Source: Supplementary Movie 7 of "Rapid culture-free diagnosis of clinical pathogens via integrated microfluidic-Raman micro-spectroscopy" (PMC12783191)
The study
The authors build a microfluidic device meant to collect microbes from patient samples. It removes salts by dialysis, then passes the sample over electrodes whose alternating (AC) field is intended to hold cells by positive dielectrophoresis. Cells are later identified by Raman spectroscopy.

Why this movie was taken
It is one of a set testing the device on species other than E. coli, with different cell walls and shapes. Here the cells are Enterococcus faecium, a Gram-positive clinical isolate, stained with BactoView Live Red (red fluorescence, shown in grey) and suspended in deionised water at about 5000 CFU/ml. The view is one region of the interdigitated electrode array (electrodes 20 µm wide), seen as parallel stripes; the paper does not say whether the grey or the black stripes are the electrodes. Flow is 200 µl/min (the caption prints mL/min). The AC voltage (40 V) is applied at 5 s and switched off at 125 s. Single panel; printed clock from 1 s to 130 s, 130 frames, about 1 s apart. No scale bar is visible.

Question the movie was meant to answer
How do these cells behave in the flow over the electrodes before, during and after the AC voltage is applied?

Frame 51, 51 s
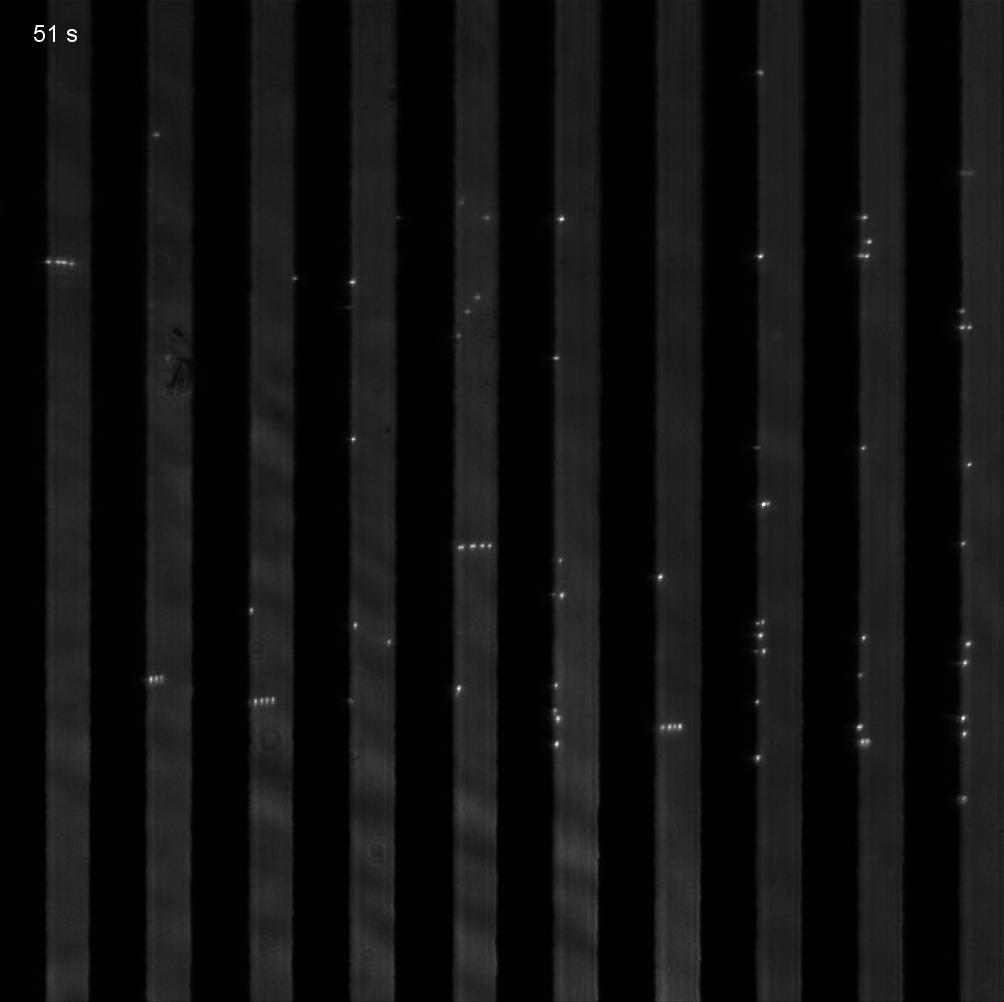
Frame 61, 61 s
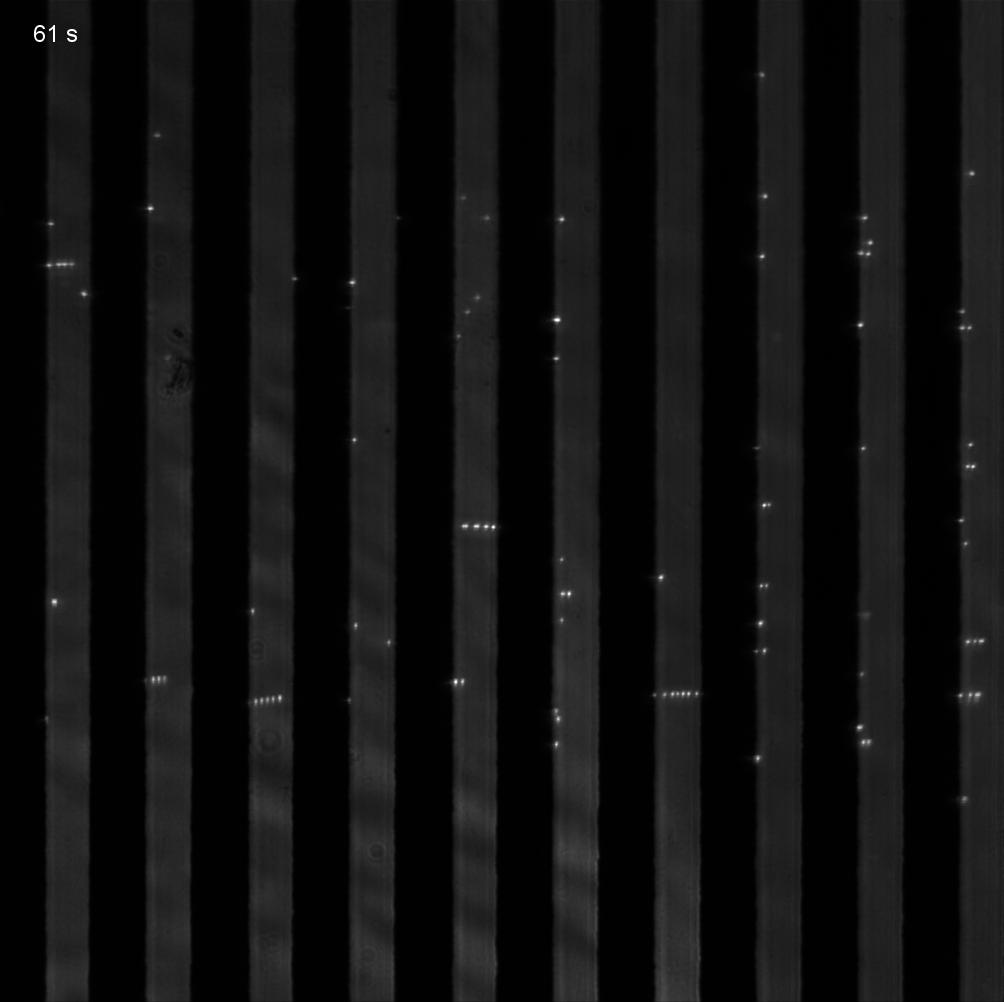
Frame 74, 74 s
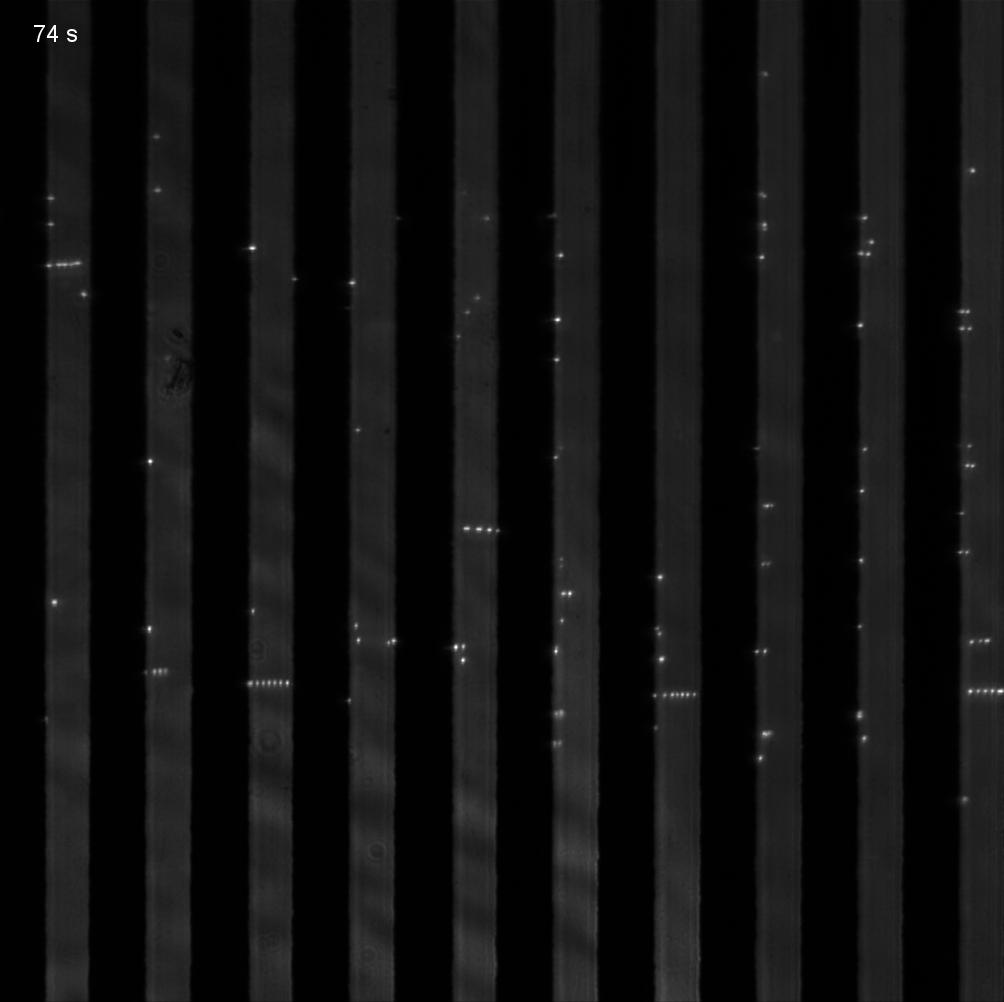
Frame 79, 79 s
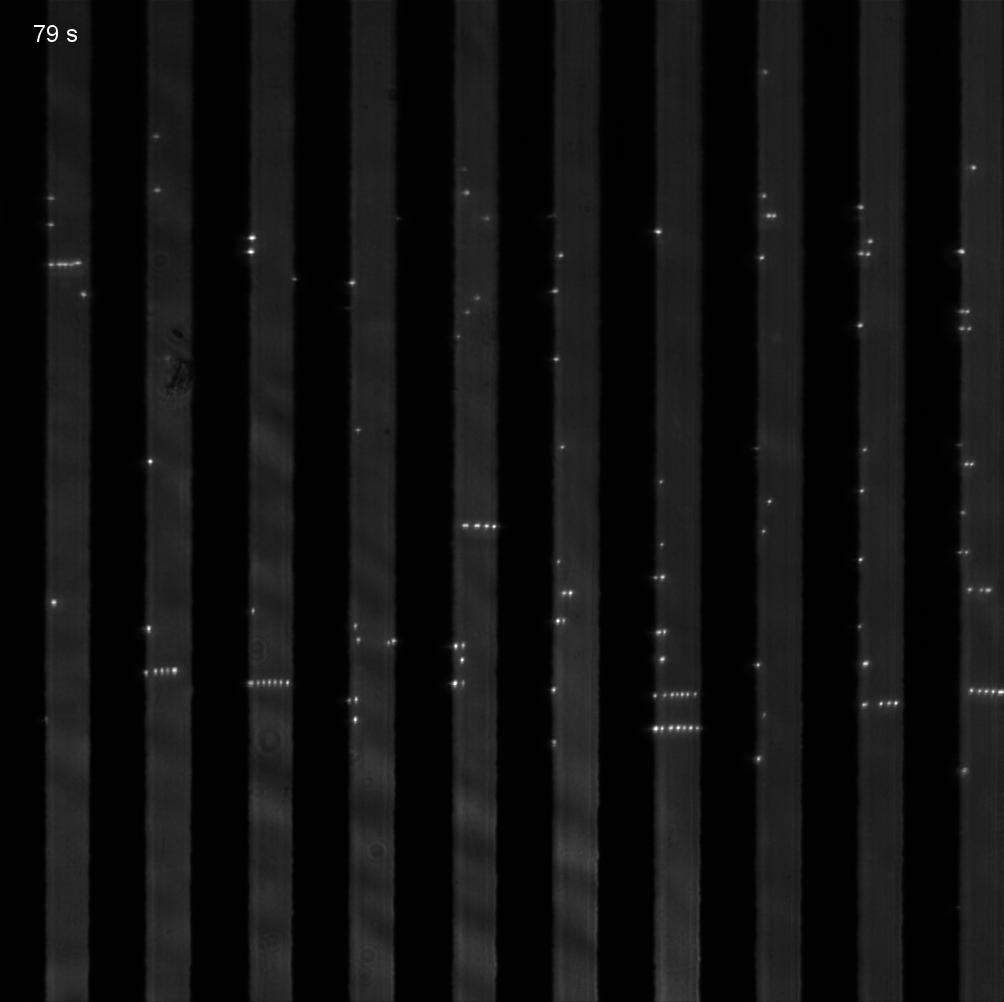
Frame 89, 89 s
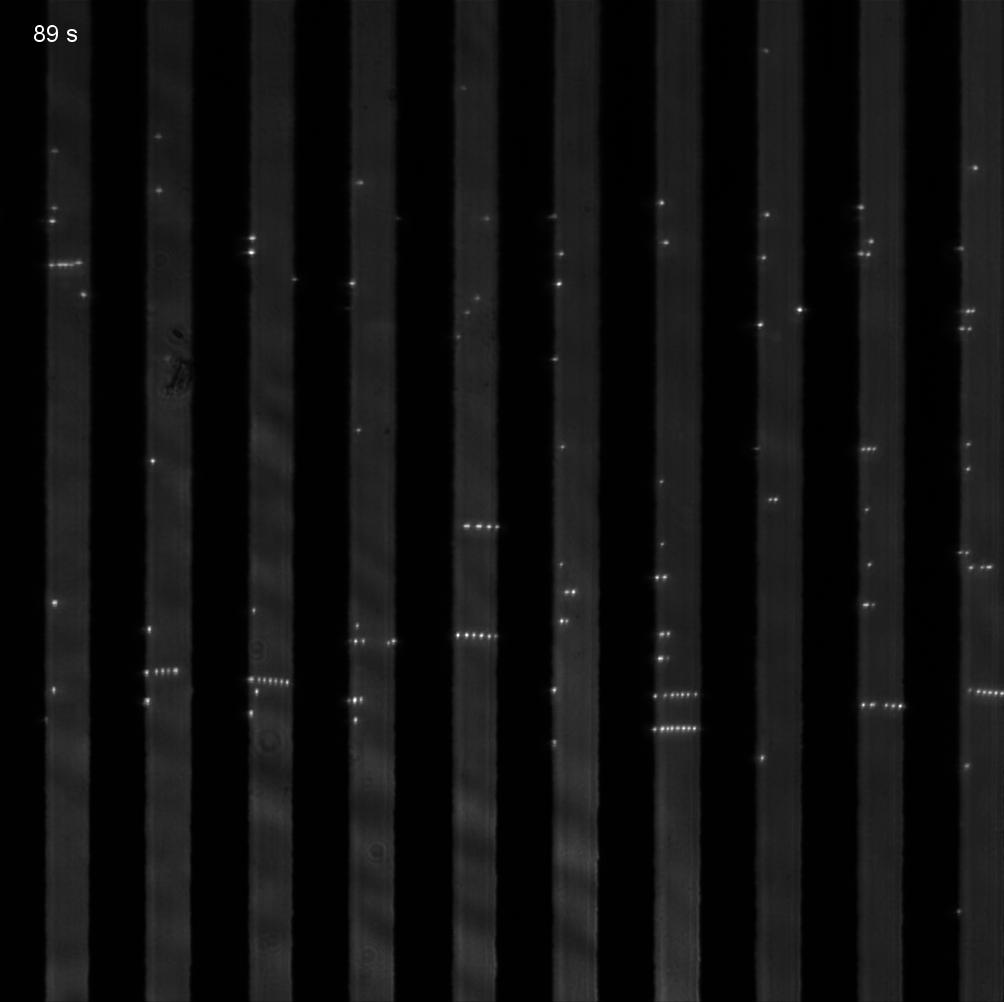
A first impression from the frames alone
Cells in spanning chains stand apart and pack closer as more join, instead of touching like ordinary pearl chains. Seen: points within rows are separated by more than one coccus width (about 2-3 um if the stripe repeat is taken as 40 um). The first seventh-stripe row has a wider space behind its edge cell. The second seventh-stripe row and the ninth-stripe row become denser and brighter between about 79 and 117 s without getting longer. Established: induced dipoles aligned with the field attract, so pearl chains normally close to near contact. Inference: either something opposes contact (charged-wall repulsion in deionised water, local electrically driven flow, or competing pull toward both electrode edges), or each visible point is a diplococcus or is separated from the next by dim or unstained cells. A compressible row would mean the chain acts as a set of mutually spaced cells held at two ends.

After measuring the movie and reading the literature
Trapped bacteria form spaced rows that often tighten
In one recording, bacteria held by an alternating electric field lined up in rows with visible spaces between many of them, and in six of nine clear joining events the cells already in the row ended up closer together on average.

What cannot be tested comes first: the movie shows glowing points, not cell outlines. Whether the spaces hold unseen cells, and what force keeps the points apart, stay open. Everything below is one recording of Enterococcus faecium.

The first reader said cells in rows stand apart and pack closer as more join. The spacing is there. In the first seventh-stripe row the points are about as narrow along the row as across it, near 1 to 1.3 um, yet lie 2 to 4 um apart. All 15 pairs of narrow points that I could fit stood 1.8 um or more apart, although the method separates such points at 1.2 um. Wider points, probably doublets, cannot be judged below about 1.8 um.

The tightening is common but not universal. Across four rows followed as they filled, mean spacing fell, for example from 7.4 to 6.0 pixels between six and eight cells. Part of that is arithmetic, and rows lengthened by about a tenth. A stricter test asks what happens to cells already present. Of nine count increases with added light, the mean old gap fell in six and rose in three, two of which may be row merges; every gap shrank in three. A row already near 2 um barely changed. Another row widened with no visible change in number.

Two ordinary accounts take much of the weight. The paper's images show doublets about 2 um long, so the tightest rows may simply be touching. And one ninth-stripe gap stays about twice its neighbours while the row tightens, as an unstained cell would make it, though averaging reveals no glow there.

My best reading is separate cells held on field lines between two edges, closing to a floor near 2 um. Free pairs also stand apart, so pull from both edges is not enough. Charged-wall repulsion in deionised water is possible at short range by my own estimate; it would not explain the widest gaps.

K. pneumoniae also has spaced rows, tighter with more cells when pooled, but its one usable joining event showed no change. The other movies opened have no resolvable spanning row.

The paper pictures these rows in Supplementary Fig. S4 and describes only accumulation. The nearest paper opened concerns nanowires spaced by repulsion, sideways to the field; a pearl-chain paper models touching beads. I found no report of spaced bacterial rows along the field, in a limited search. Phase contrast or a membrane dye at high resolution would decide.

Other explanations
1. Unstained or dim cells fill the spaces (about 35% as main cause). For: in row 9 one gap is 14.2-14.7 px beside neighbours of 6.9-7.2, then 10.9 beside 5.8, then 10.1 beside 5.2, a ratio staying near 1.9-2.1 as one hidden cell would give; 5a changes spacing without visible joins. Methods: cells are stained with one dye and washed, so unstained cells are possible. Against: a 21-frame average shows no peak there (minimum 7 counts against about 100), and gaps in 5a, 5b and 7a are not multiples of one length. Not decidable here.
2. Points are diplococci in contact (about 15% for the whole finding; likely for the tightest rows). For: S3 shows doublets about 2 um long, 2 um is 5 px, and compression stalls near there. Against: narrow spots up to 10 px apart in 7a.
3. Row rises out of plane, shortening projected gaps (about 5%). Height not measured; spot widths do not grow consistently.
4. Electrically driven flow round the cells: untested; 100 kHz in dilute water makes strong electro-osmosis unlikely (inference).
5. Peak merging, focus or display. Rejected for narrow spots by the synthetic control; for 4 px spots separations under about 4.5 px cannot be judged, so absence of close wide pairs is not evidence.

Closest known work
Nearest opened: PMC6071136 (passages). Nanowires held across electrode gaps by dielectrophoresis stand evenly a few micrometres apart through electrostatic repulsion, and closer when more arrive. Same: attraction loads an array whose members repel. Differs: nanowires, spaced sideways to the field, where dipoles repel.
PMC6187656 (passages): pearl chains of 10 um beads in deionised water across electrode gaps; its model starts with touching particles.
PMC4094478 (passages): mammalian cells form dipole chains near electrodes; no spacing result in the passages read.
PMC6190311 and PMC4555105: abstracts only.
Left as new: the measured spacing of bacteria along the field and its frequent tightening as cells join, in one movie. The cause is not established.

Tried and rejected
My earlier wording that added cells make the whole row shrink was too strong: the event count gives a fall in mean gap in 6 of 9 and in every gap in 3 of 9. Repetition in K. pneumoniae holds for pooled spacing only. Focus or display as cause of brightening: light per cell steady. Hidden cells as exact multiples: only row 9 shows a doubled gap. Two-edge pull as sole cause: free pairs also stand apart. Gap against spot width: rho 0.36, p 0.03, n 36, weak. E. coli with a genetic label as control: half resolution and no spanning rows. Not possible: voltage dependence, recoil at switch-off (1 s frames), reversal on loss of a cell (no clear loss event scored). Searches cover open titles and abstracts only.

